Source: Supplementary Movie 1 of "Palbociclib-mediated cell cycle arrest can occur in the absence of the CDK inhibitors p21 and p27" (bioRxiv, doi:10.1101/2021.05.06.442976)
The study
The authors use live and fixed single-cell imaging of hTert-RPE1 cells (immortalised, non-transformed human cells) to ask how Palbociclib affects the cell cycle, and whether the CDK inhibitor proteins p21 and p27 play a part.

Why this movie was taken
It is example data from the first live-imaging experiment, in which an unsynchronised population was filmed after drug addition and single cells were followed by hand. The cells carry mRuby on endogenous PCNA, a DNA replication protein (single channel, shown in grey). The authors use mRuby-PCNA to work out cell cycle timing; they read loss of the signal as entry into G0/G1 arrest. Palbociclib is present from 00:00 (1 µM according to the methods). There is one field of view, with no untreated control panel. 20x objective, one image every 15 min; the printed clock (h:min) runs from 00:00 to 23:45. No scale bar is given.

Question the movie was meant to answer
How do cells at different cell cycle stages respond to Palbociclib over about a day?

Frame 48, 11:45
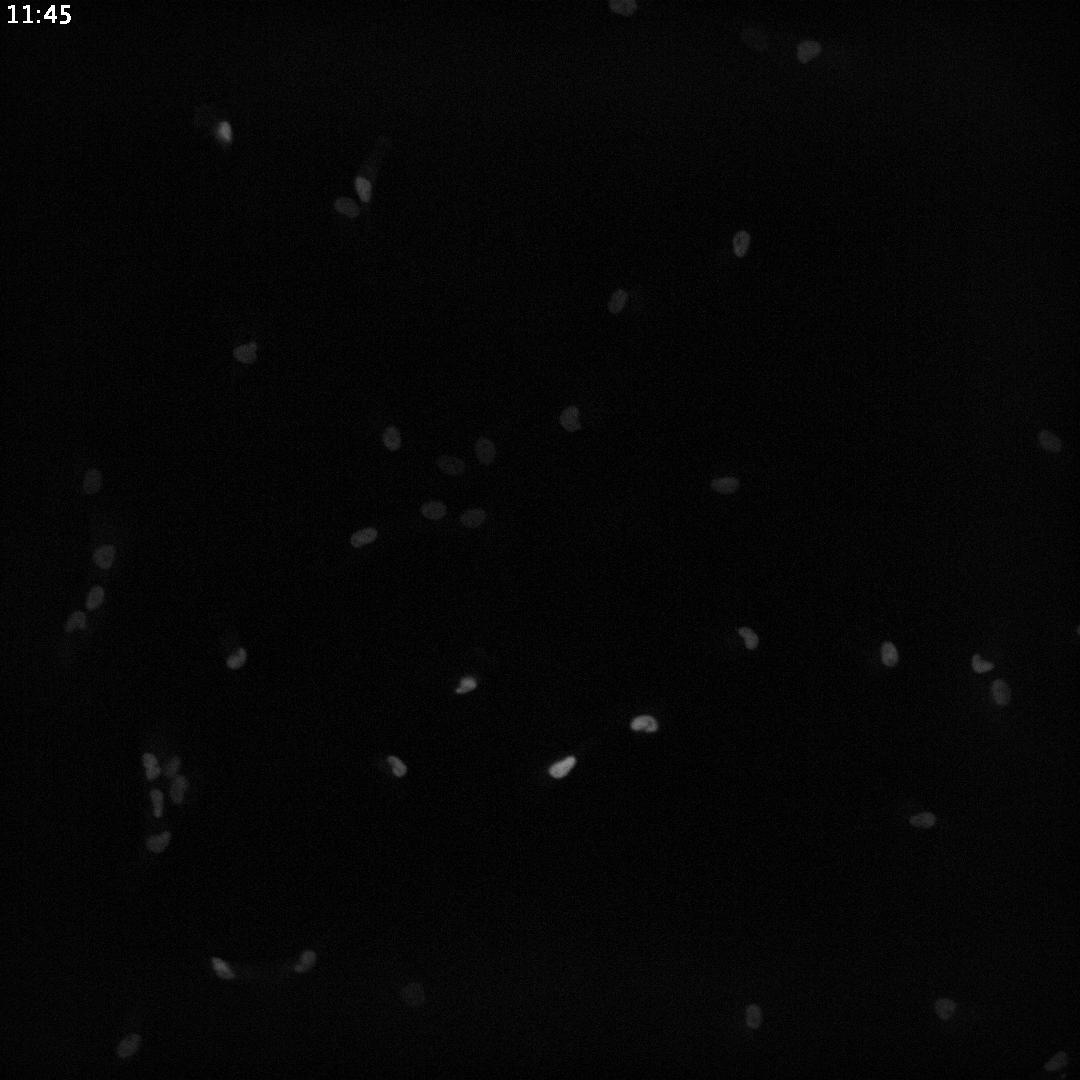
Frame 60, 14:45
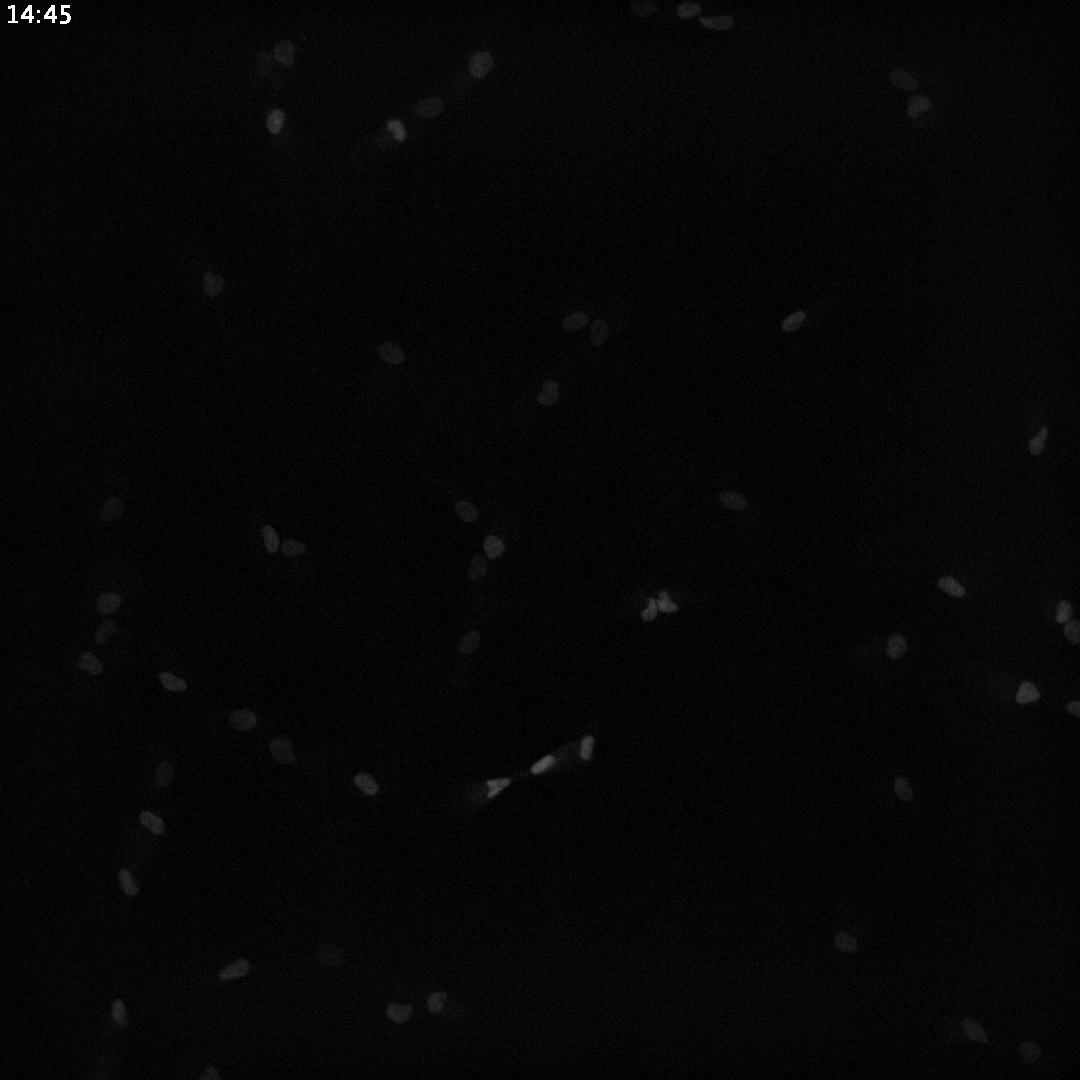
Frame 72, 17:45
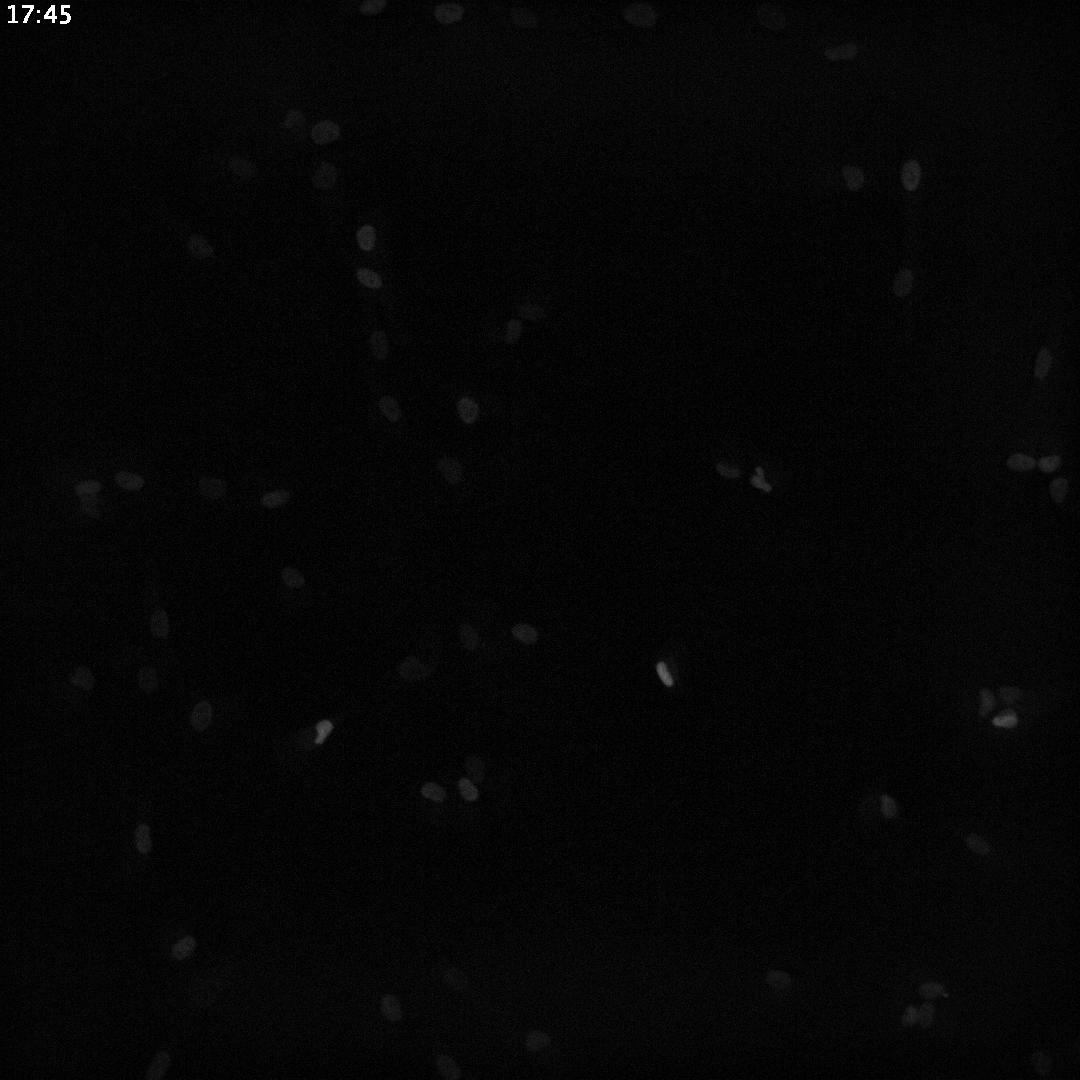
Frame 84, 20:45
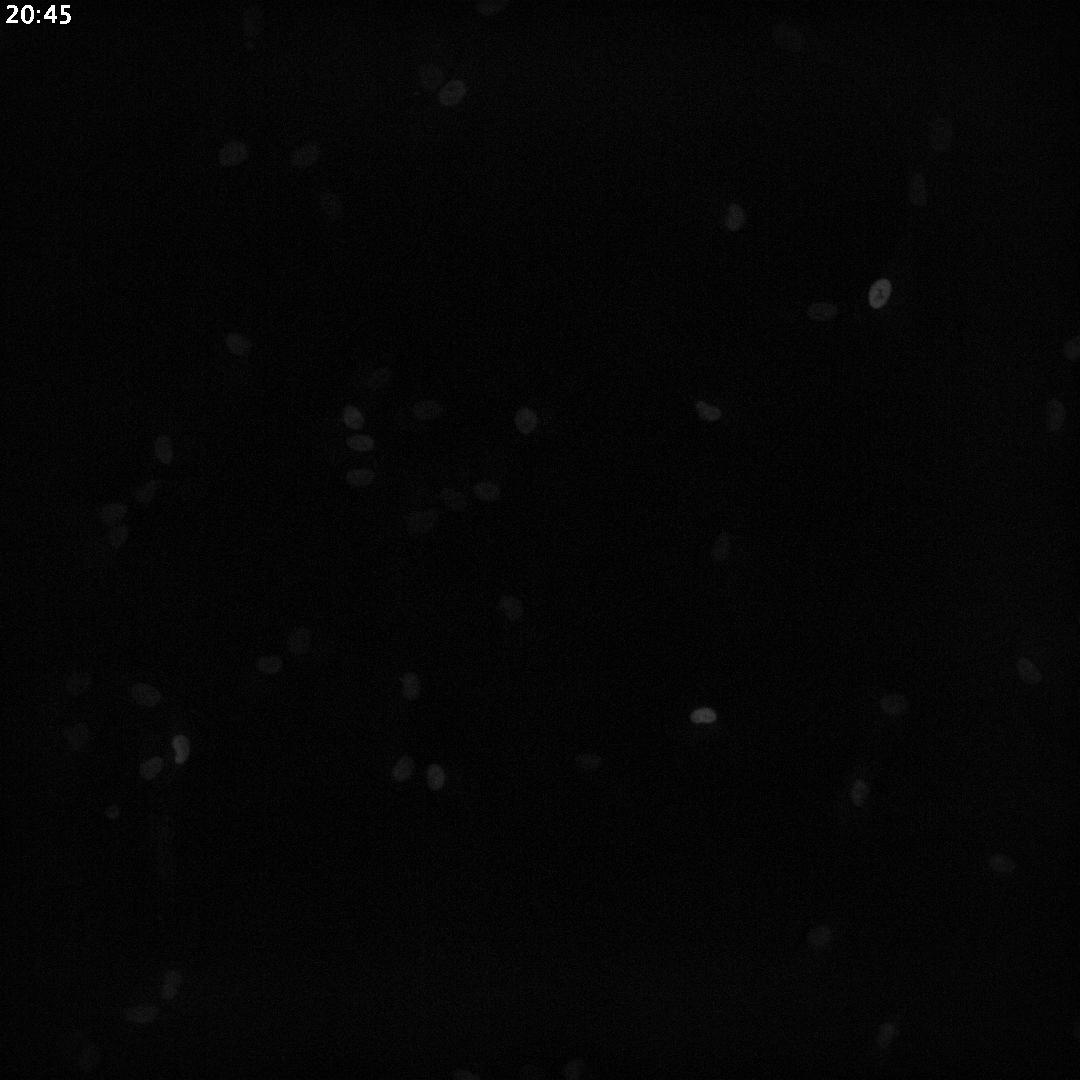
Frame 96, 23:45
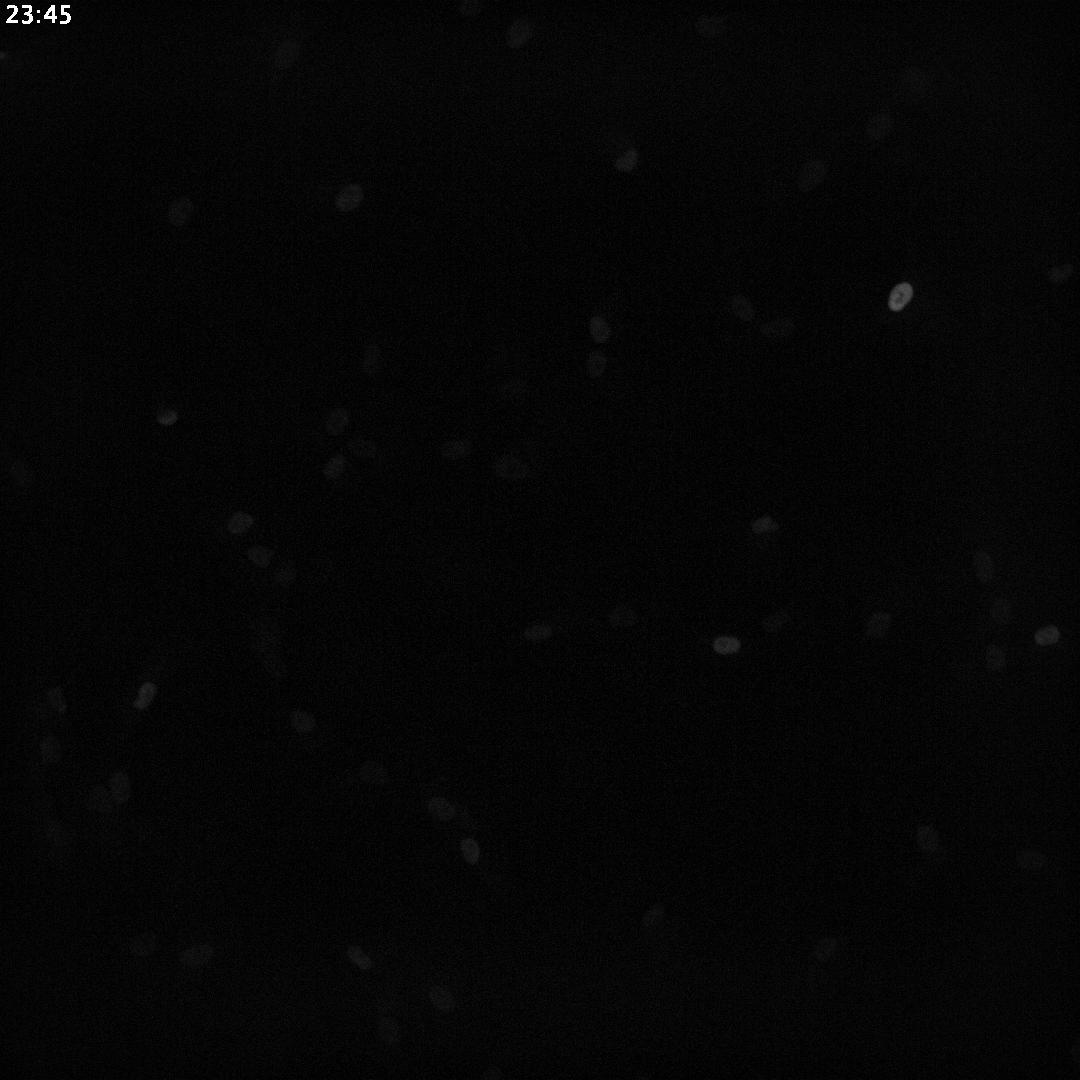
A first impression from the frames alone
One nearly PCNA-negative cell re-accumulates PCNA during continuous Palbociclib. Frames: from about 15:00-16:00 this nucleus brightens steadily without shrinking while almost all others fade; my notes put the total rise at about sevenfold. Knowledge: PCNA is an E2F target, and its rise accompanies S entry with this reporter in RPE1 cells (PMC5464964); delayed CDK2-driven entry under Palbociclib is reported in other non-transformed cells (PMC7576148). Inference: this cell may have been deeply quiescent before regaining E2F activity, so the lowest PCNA state may not be the most stable one. Its history before it entered the field is unknown, and loss of drug action in this one cell is not excluded.

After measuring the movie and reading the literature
One dim cell brightens despite the cycle-blocking drug
While the other cells followed lose or merely keep a DNA-replication protein late in treatment with a drug that blocks division, one cell that arrives almost without the protein steadily makes it again; whether it goes on to copy its DNA is not shown.

Not tested, and not testable here: DNA replication, phospho-Rb, CDK2 activity, the cell's earlier history, and drug activity. What follows separates what is seen from what is inferred.

Seen. Palbociclib should push RPE1 cells into G0/G1, with loss of mRuby-PCNA. One nucleus does the reverse. It enters at the top edge at about 10:15 among the dimmest objects and ends as the brightest. One unbroken 54-frame track shows integrated PCNA rising 14-fold raw, 11-fold after correcting edge shading, and still over fivefold from 14:45-15:45, well inside the field. Area is stable and nothing saturates. None of 30 other nuclei followed over that interval rose; their median fell to about 0.41. One other nucleus did gain PCNA in the drug, but early: it nearly doubled in the first 6 h, showed bright foci at 8:00-9:15 and divided at 12:30. It fits the paper's late-G1 class and serves as the positive control.

Inferred. The exception probably resumed G1 progression. It ends near the PCNA level that the control reached while cycling. But it shows no bright foci and does not divide. Matched to the control by level, foci would be due around or after the end of the movie; matched by the start of its steep rise, they are overdue by an hour or more. So S phase is neither shown nor excluded, and the rise is slower than in the control.

It may have been resting before drug addition. None of 12 nuclei followed from the start became so dim by 10:30-11:30. Yet one fell 6.3-fold, and a weak starter falling that fast could arrive at the same level. The wider claim, that the lowest PCNA state is the less stable, is unsupported: the one interior nucleus dim at the start stayed dim until it left.

The paper does not report it. Figure 1D ends with every cell in G1, with G1-to-S entries only within about 90 min, and follows cells from time zero, so this late arrival would not be scored. Figure 2B leaves a few percent EdU-positive cells at 1 uM, but Figures 3B and 4 show almost none, so S-phase escape must be rare.

The behaviour is known in kind: MCF-10A cells leaving starvation enter the cycle late through cyclin E-CDK2 in 1 uM Palbociclib (PMC7576148). Rb loss offers a possible route, though alone it leaves E2F low in RPE1 (PMC10687137). What remains is one RPE1 cell: a genuine exception to the summary plot, with its cause open.

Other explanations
(1) Noise, focus, shading, swap or overlap: 0.03. For: weak start near a shaded edge; a brief touch with a dim neighbour at frames 90-91. Against: over 5x from frames 60-64, well inside the field, area stable, while the nearest nucleus at each checked frame reads 23.7 falling to 11.2.
(2) PCNA re-expression without S commitment (partial G1 advance, fluctuating CDK2, stress or repair): 0.3. For: no foci, no division, slower than k32. Against: ends near the level k32 reached when cycling.
Causes that overlap with the main reading, so not summed with it:
(3) Loss of drug action in the well or cell: 0.1. For: no refresh mentioned in the passages read. Against: 0 of 30 others rise.
(4) Resistant variant, e.g. Rb-deficient: 0.1. For: a single exception. Against: should not have been so PCNA-low. Untested.
(5) Arrested by this drug dose, then escaped: 0.2. For: one of 12 followed nuclei fell 6.3-fold in about 11 h. Against: none of the 12 became as dim.

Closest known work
Nearest: PMC7576148 (Liu 2020; opened by passages). Non-transformed MCF-10A released from mitogen starvation into 1 uM Palbociclib enter the cycle late and inefficiently by cyclin E-CDK2, regardless of drug refreshing or 3 uM; BJ-5ta also used. Same: leaving a resting state in the drug, late, in a minority. Different: starvation release, CDK2 and APC/C sensors, proven S phase, thousands of cells. Left as new: a single unsynchronised RPE1 cell with a PCNA trace, S phase unproven.
PMC10687137 (Kim 2023; opened): quiescent MCF-10A and RPE1 lose Rb; some MCF-10A activate CDK2 at 25-48 h of Palbociclib. Against an Rb-loss-only cause: E2F activity stays low in both lines despite about 80% Rb loss.
PMC5464964 (Zerjatke 2017; opened): same reporter; loss marks quiescence, rise marks S onset; no re-rise under CDK4 inhibitor in passages read.
PMC8922273 (passages): RPE1-FUCCI penetrant arrest, fate after washout. PMC7653349 (passages) and PMC8290049 (passages): RPE1 arrest and release. PMC8596008: published source (passages).

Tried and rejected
Edge shading alone (5-11x remains after correction). Track swap (frame views; steps). The first threshold tracker jumped to the crescent neighbour before frame 58 and was replaced by watershed plus assignment. Display rescaling (others fade simultaneously). Condensation (area constant). Repeated or spliced frames (differences 2.7-4.3, no zeros). Runner-up risers: one linking jump, one shape change, one real early S entry. The automatic foci list for late dim nuclei is noise-dominated and was not used. Lowered after checking: S entry 0.4 to 0.35, drug-arrested-then-escaped 0.1 to 0.2, novel case 0.15 to 0.1.

